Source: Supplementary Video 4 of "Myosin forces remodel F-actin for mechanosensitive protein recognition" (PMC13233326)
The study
The authors use purified proteins on holey carbon cryo-EM grids to ask whether forces from myosin motors affect the structure of actin filaments. No cells are in this movie.

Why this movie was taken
It shows the single-motor assays by light microscopy, at room temperature and before any freezing. Filaments were grown from biotinylated seeds, giving a biotinylated region at the pointed end meant to be held by streptavidin on the grid; some filaments may be unanchored. Surface-attached GFP-tagged motors act on them with ATP present. Left panel, "Pointed end": myosin VI, which gives pointed-end-directed force. Right panel, "Barbed end": myosin V, which gives barbed-end-directed force. Blue is rhodamine-actin (epifluorescence). Grey is eGFP-myosin, which marks the grid substrate; the methods describe single substrate images taken before and after each sequence, so grey is probably static. White arrowheads were added by the authors to mark events. Exposures were every 2-3 s; the printed clock runs from 0 to 150 s. A scale bar is drawn but its length is not given in the available text.

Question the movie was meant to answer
How do the shape, position and continuity of filaments change over time with each motor, and do the two panels differ?

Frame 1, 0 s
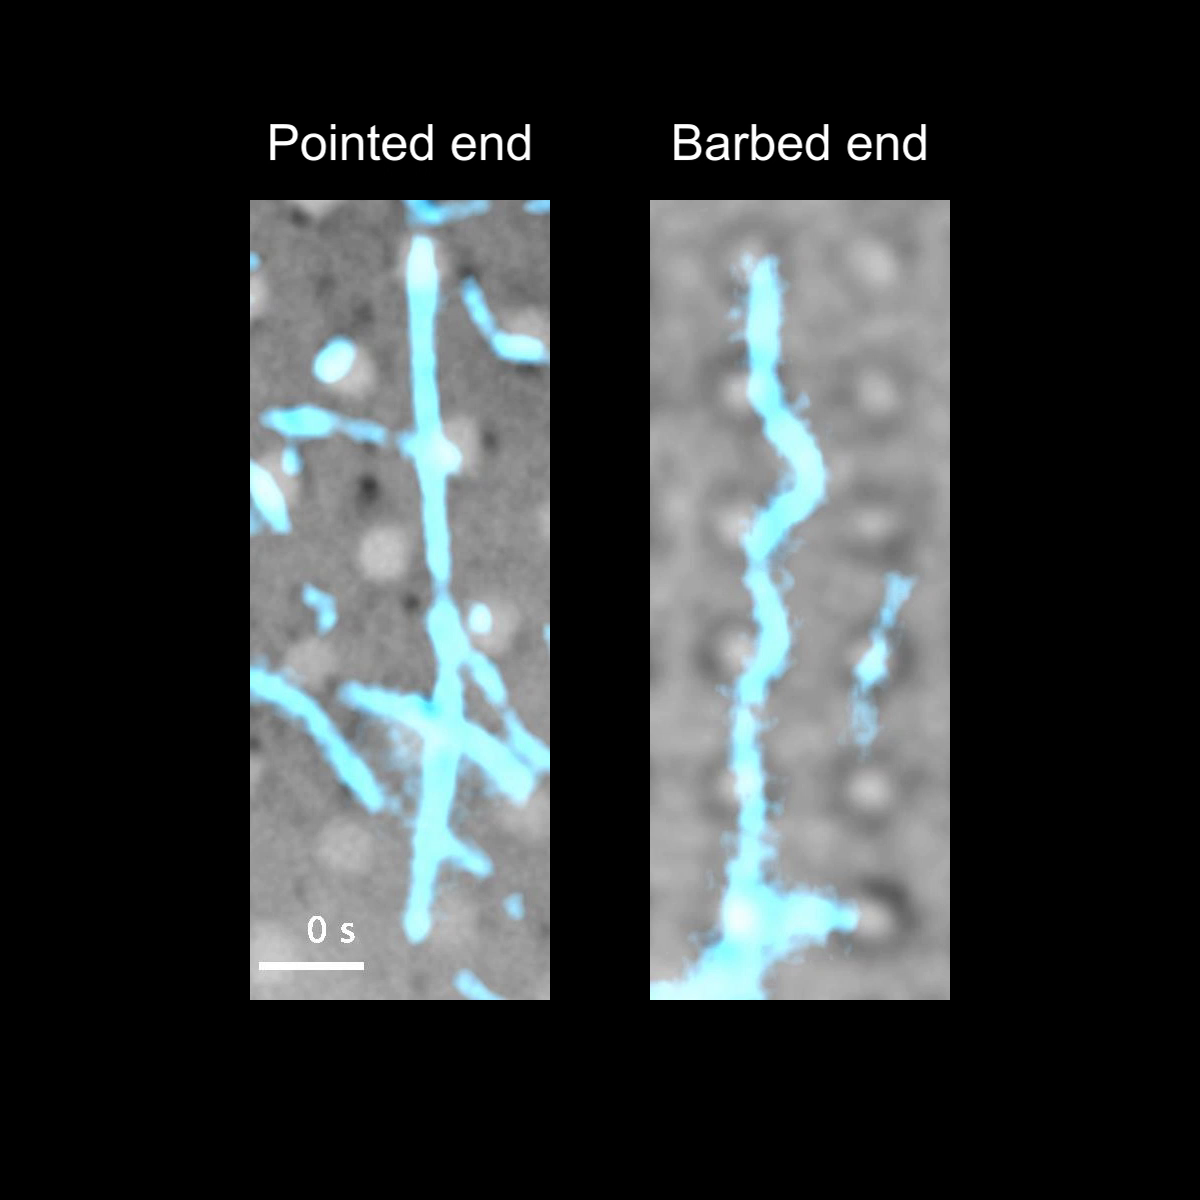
Each actin filament is a polar polymer, with distinct barbed and pointed ends. Myosin converts ATP hydrolysis into steps along it, so motors fixed to a surface move the filament opposite to their own walking direction. Myosin VI walks toward the pointed end and should drive filaments barbed end first; myosin V does the reverse. The biotinylated pointed region, if held by streptavidin, resists that motion. Myosin VI should then pull the stretch between anchor and motor taut, whereas myosin V should push it toward its anchor and buckle it. The experiment asks whether the filaments behave this way and remain intact under load.

At 0 s, the long filament with myosin VI runs nearly straight across the holey film, among shorter filaments that cross or abut it. The one with myosin V already weaves through several bends, most sharply in its upper half, and meets other actin at its lower end. This contrast fits tension versus compression, but one frame cannot establish it: the filament may have landed bent and been pinned that way. Neither polarity nor anchorage is visible, and blur hides whether a thick line is one filament or several. Persistent straightness in one and changing bends in the other would support motor loading.

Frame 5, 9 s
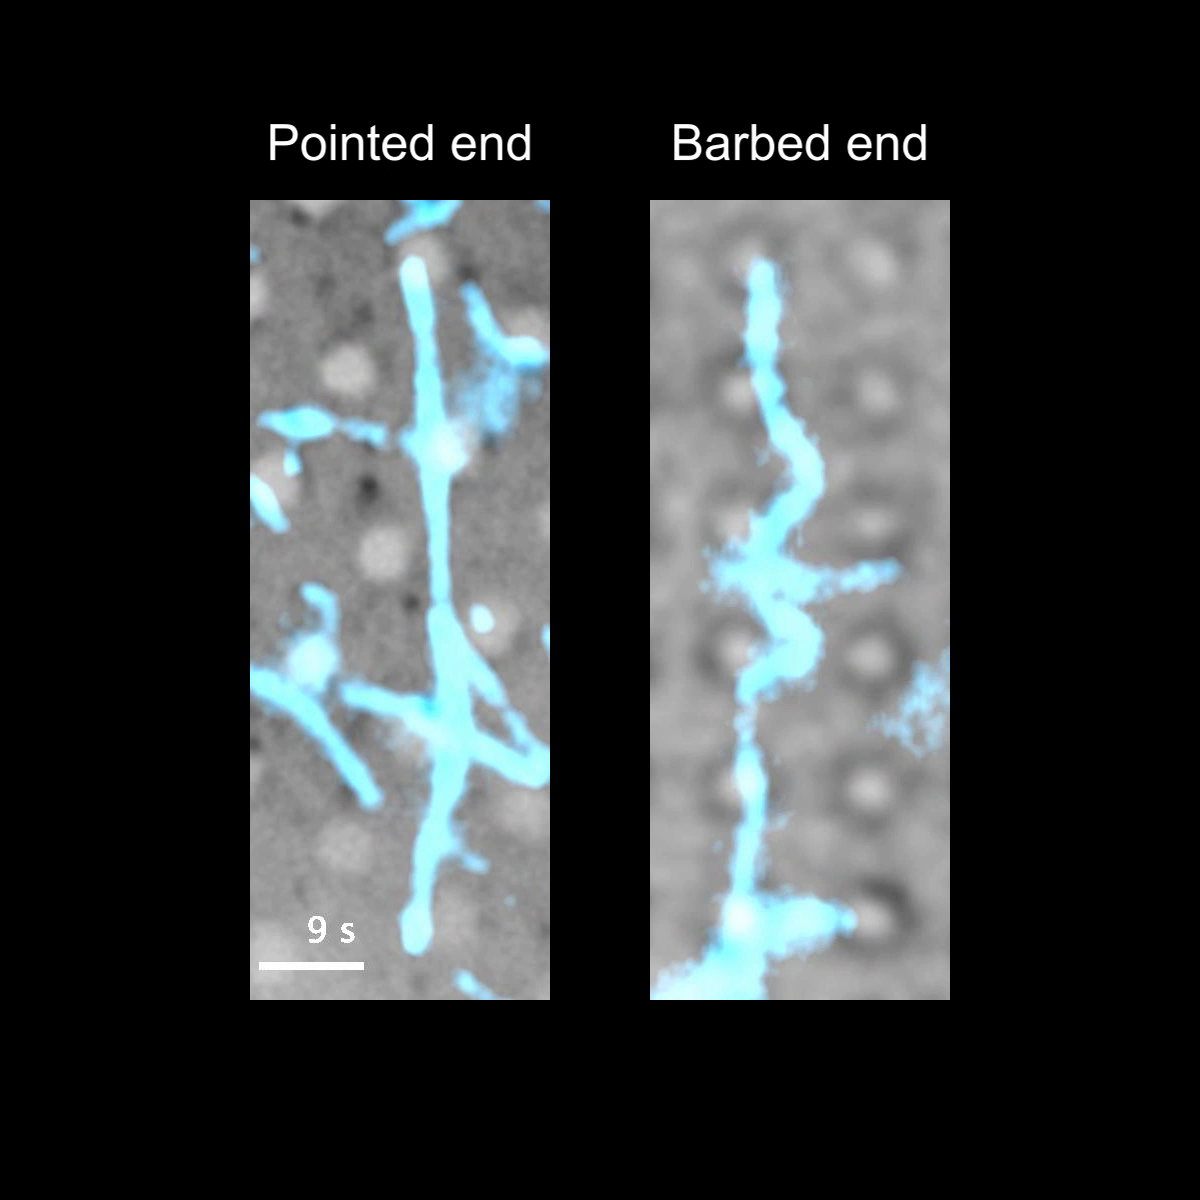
The myosin V filament is now bending actively, as expected if motors push it against a point that resists. Its middle bend grows from a shallow bulge into a tight hook while its upper bend and free end barely move, so length is probably being fed into that stretch. This weakens the idea that it simply landed bent, at least there. The hook is already deepening by 3 s, before a second filament lands just above it at 6 s, so that contact did not start the bending.

The myosin VI filament stays nearly straight but slips lengthwise: its upper end retreats and its lower end advances by a similar small distance. Neighbours do not share this shift, which argues against drift. Motor gliding is likely, perhaps with a slack or missing anchor; if so, the lower end is barbed. Straightness alone therefore does not prove tension. Neither long filament clearly breaks. Short filaments come and go in both panels, probably binding and releasing.

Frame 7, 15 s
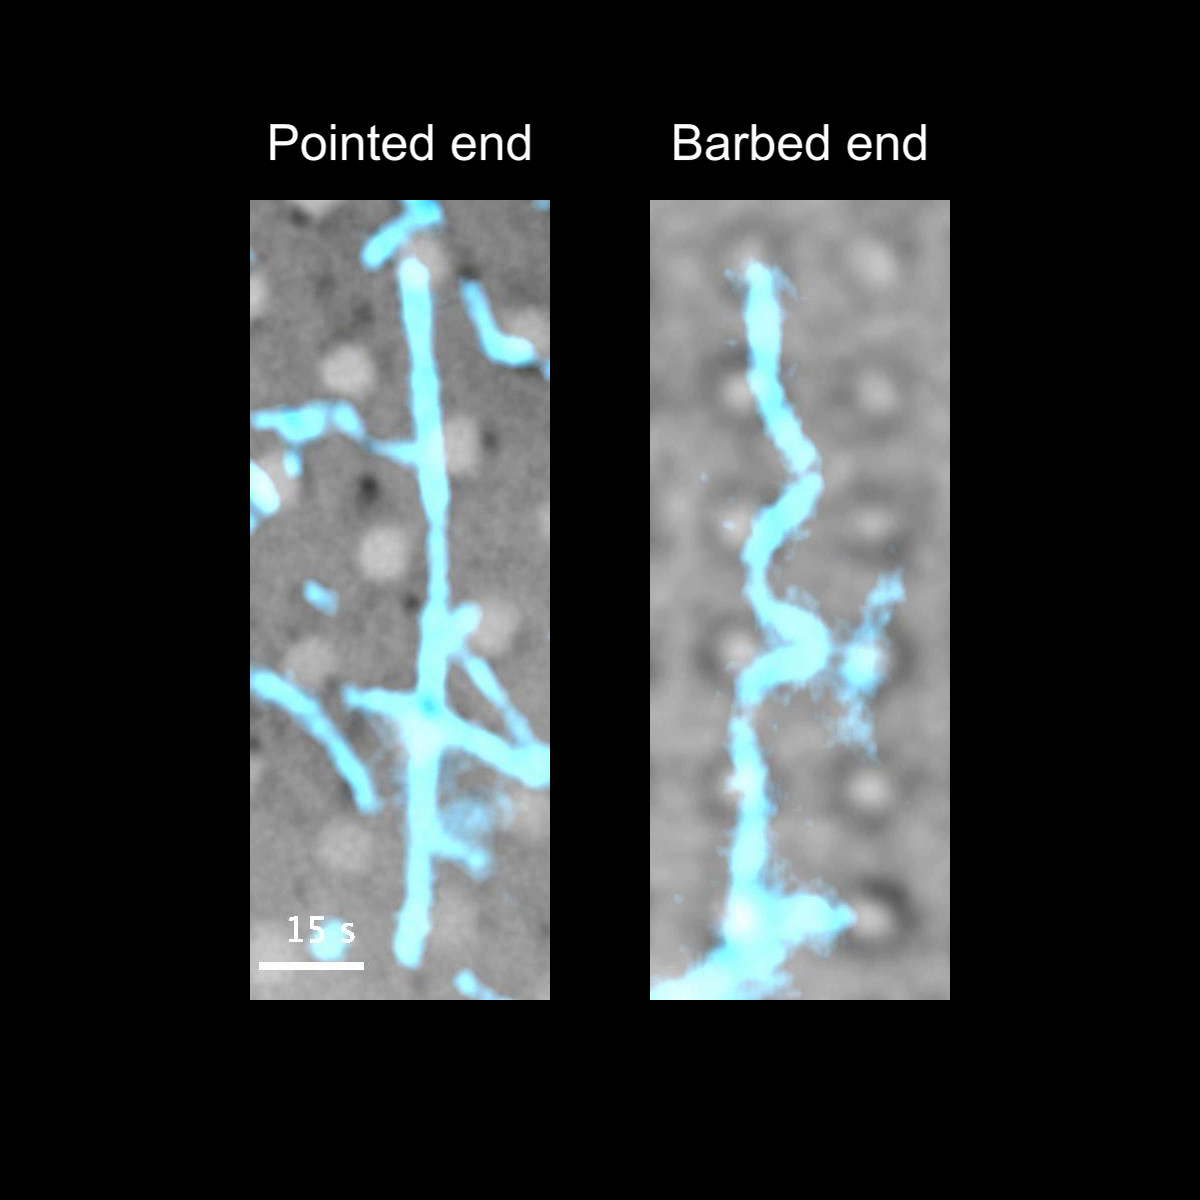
The myosin VI filament stays close to straight under its motors. Its lower end creeps a little further while its upper end looks unchanged, and the sideways bow in its lower half flattens. That could be slack being taken up against a pointed-end anchor, but its end-to-end distance grows by only about 1.5%, no more than blur and tilt could produce. The lengthwise gliding seen by 9 s is therefore not excluded, and surface friction could also hold the upper end.

The myosin V filament keeps its hook after the crossing filament swings away, so that neighbour was not holding the bend in place. The upper bend, rounded at 9 s, has sharpened into an angular kink by 15 s, so compression is probably concentrating curvature there. The filament narrows at that apex and just below the hook. In other work, myosin-driven compression buckles actin and breaks it once the bend becomes tight enough (PMC3545444), but here focus or blur could thin the signal, and I see no clear separation.

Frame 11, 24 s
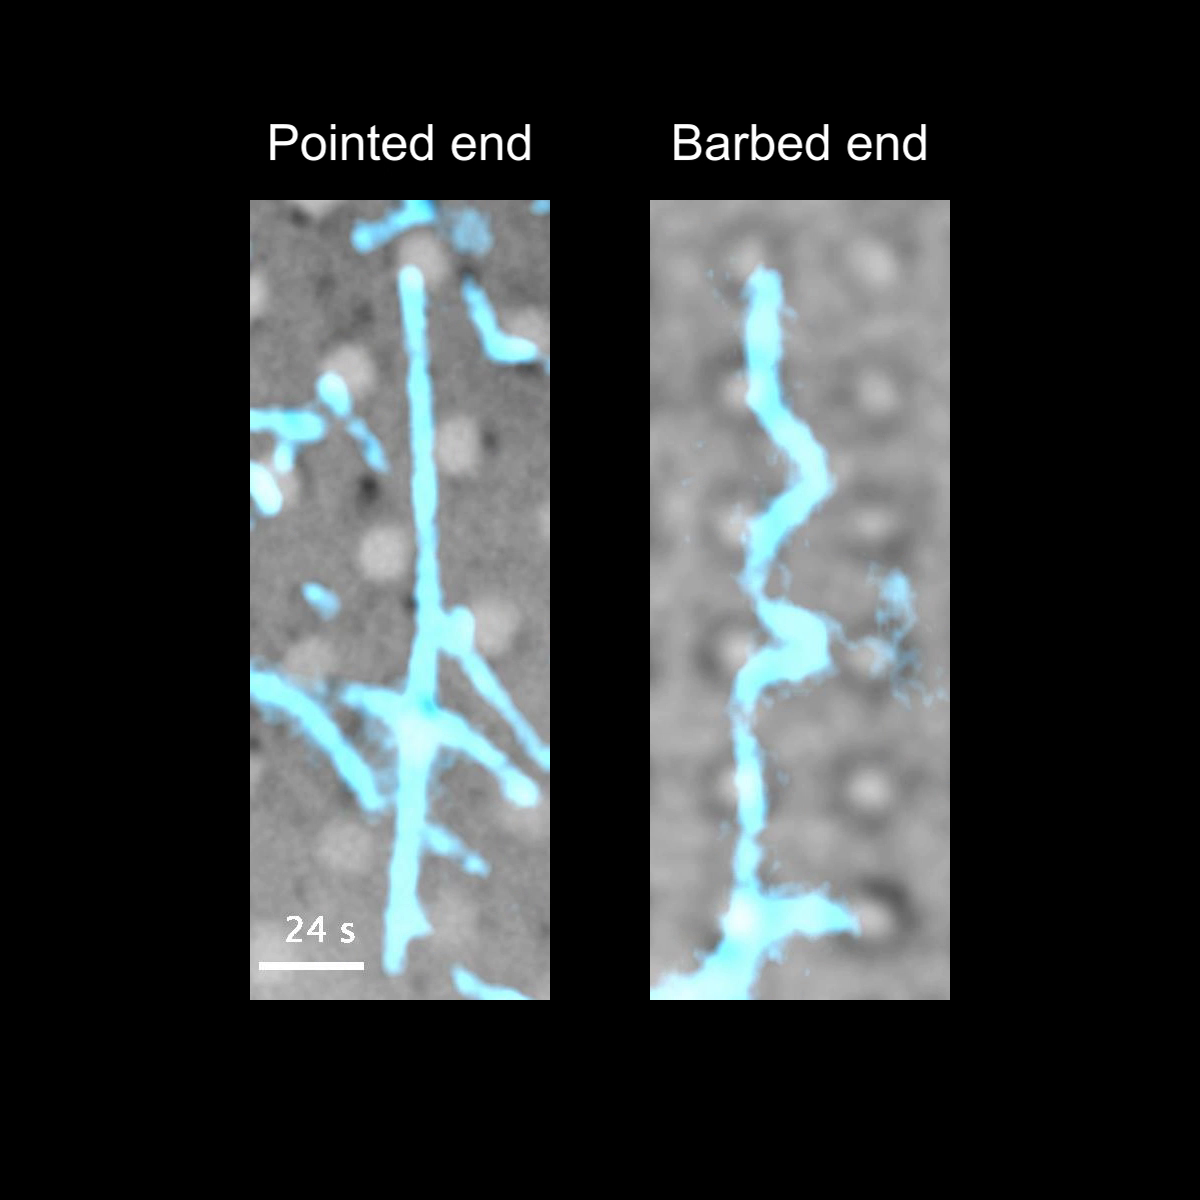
The myosin VI filament is still sliding lengthwise: both ends shift the same way again, by about 1% of its length, making roughly 4% since the start, with the distance between them unchanged. That fits motors drawing the whole filament barbed end first, perhaps until a loose anchor tightens. Its lower end also swings sideways, leaving a short spur beside the tip, perhaps a second filament on the surface. A neighbouring filament lets go of its upper half by 21 s without the long filament springing sideways, so that contact was not what kept it straight. That neighbour also opens a gap at its bend, through either breakage or two overlapping filaments parting.

The myosin V filament is still buckled and becomes more angular, as expected if motors keep pushing it against resisting points. Its upper bend swings slightly further outward, and the hook sharpens into a pointed elbow while both ends stay nearly fixed. The upper apex that looked pinched at 15 s is continuous again, so that thinning was not a break. The stretch between the two bends thins at 21-24 s, but so does the stretch just below the hook, which has been faint since about 6 s. Focus could explain either, and I would not call the filament severed.

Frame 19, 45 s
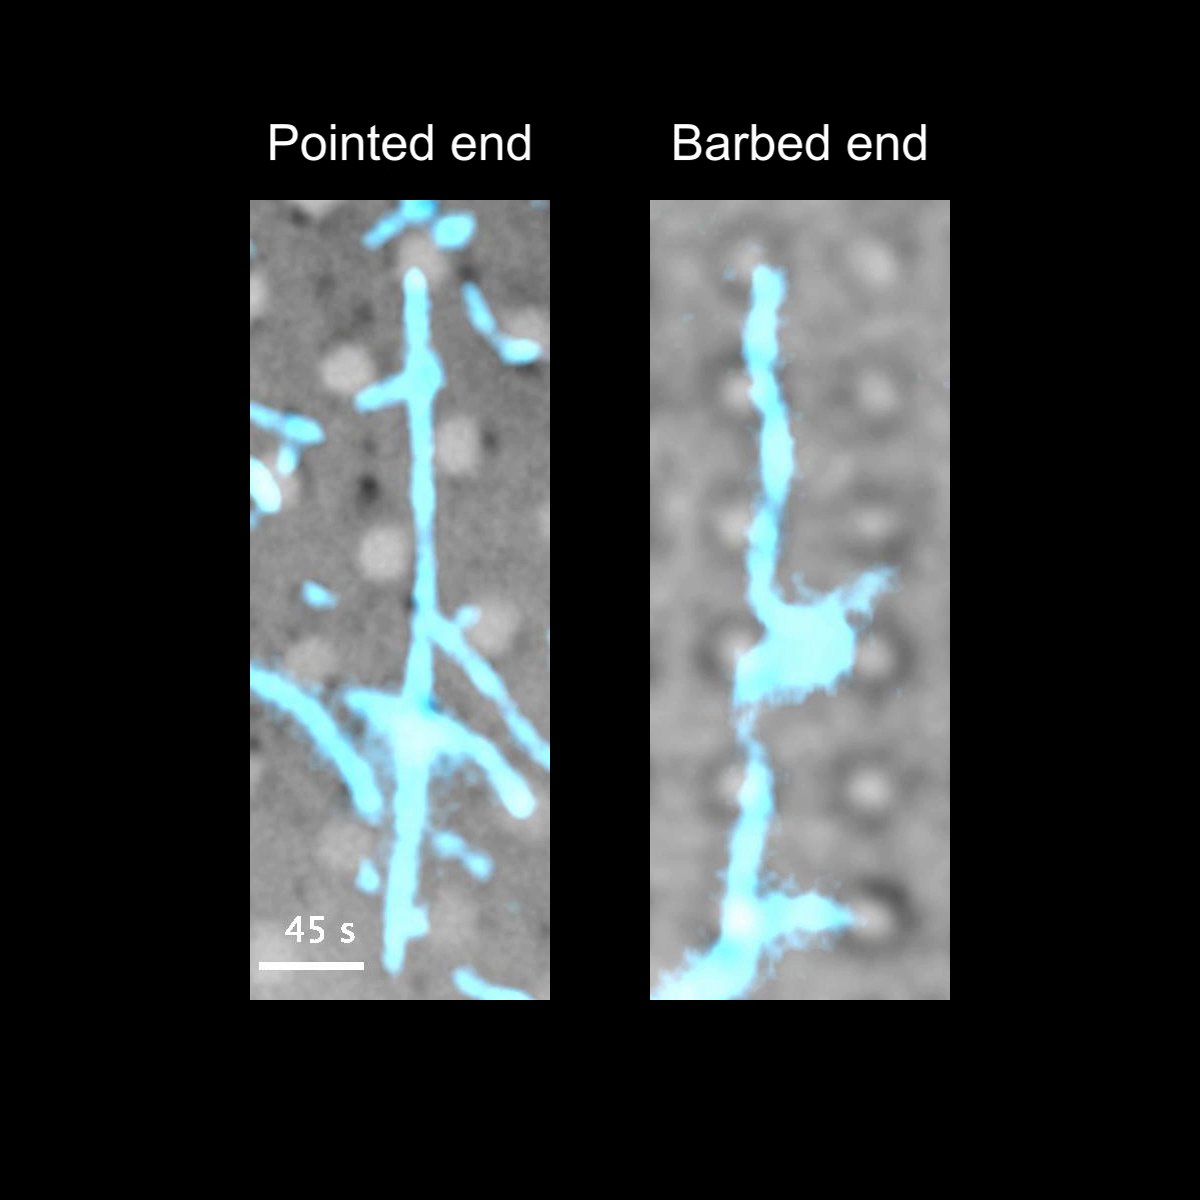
The myosin V filament abruptly redistributes its stored bending. Both buckles persist through 42 s, while the arms of the lower hook fold close together. By 45 s the upper bend has nearly straightened and the hook has become a broad mass reaching further out, with the upper end still fixed. The slack probably passed down into the hook when a pinning contact between the bends, perhaps a motor, let go: one large buckle costs less energy than two, but needs that contact to release. A loosely tethered filament hovering nearby at 42 s may also have joined the mass, whose new tail points that way. The stretch between the bends regained its signal, so it was not severed; the faintest link remains the one just below the hook, which weakens a little further from 33 s but is not clearly cut.

The myosin VI filament stops sliding. After shifting by about 4% of its length up to 24 s, both its ends now stay still and it remains straight, as expected if slack has run out and the motors have stalled against an anchor, although adhesion to the surface would look the same. A short neighbour attaches to its upper half without visibly deflecting it.

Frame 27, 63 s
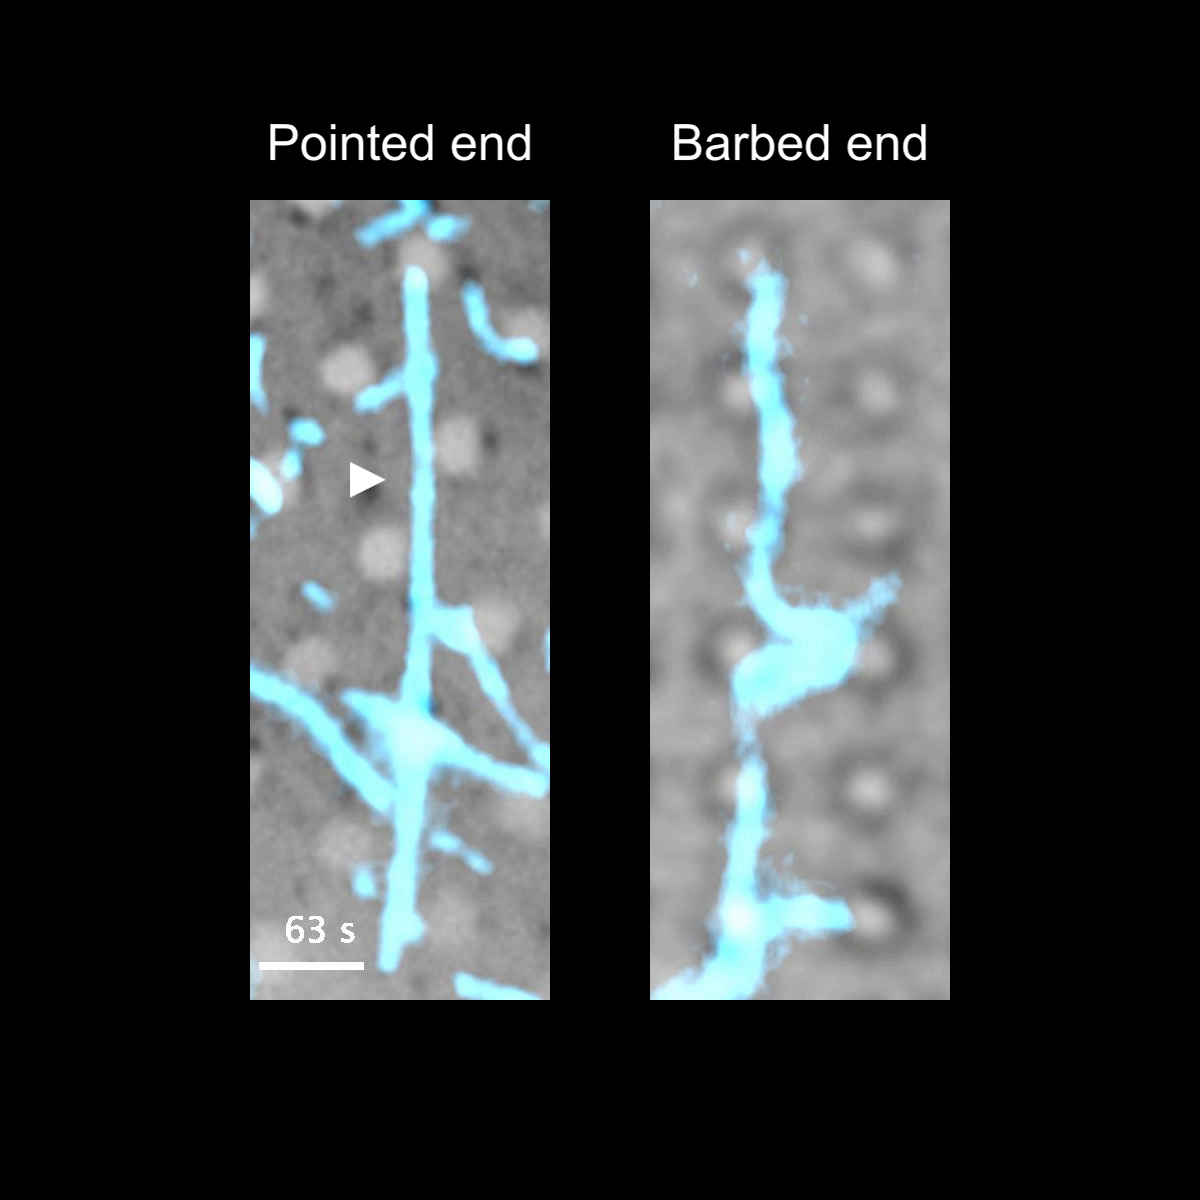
The myosin V filament settles into a tight hairpin, so the 45 s jump was a lasting change: the upper bend does not re-form, and the stored length stays in one buckle. By 51 s the broad mass resolves into two closely apposed arms. The blurred filament beside it detaches, touches the hairpin's tip again by 54 s, swings free at 60 s and is back at 63 s. Part of the mass was therefore probably this mobile neighbour overlapping the fold, as I suspected. The hairpin persists whether or not it touches, so motors and other surface contacts probably hold the bend. The link below is interrupted at 48 and 51 s, yet a faint bridge is back by 54 s and clear by 60 s without the pieces having moved apart, so these lapses are more likely focus or weak signal than severing.

The myosin VI filament stays straight with both ends still fixed, while neighbouring filaments bend and shift against its lower half. That suits tension but also firm adhesion. The authors' arrowhead marks its upper half, where I see a continuous filament and no break yet.

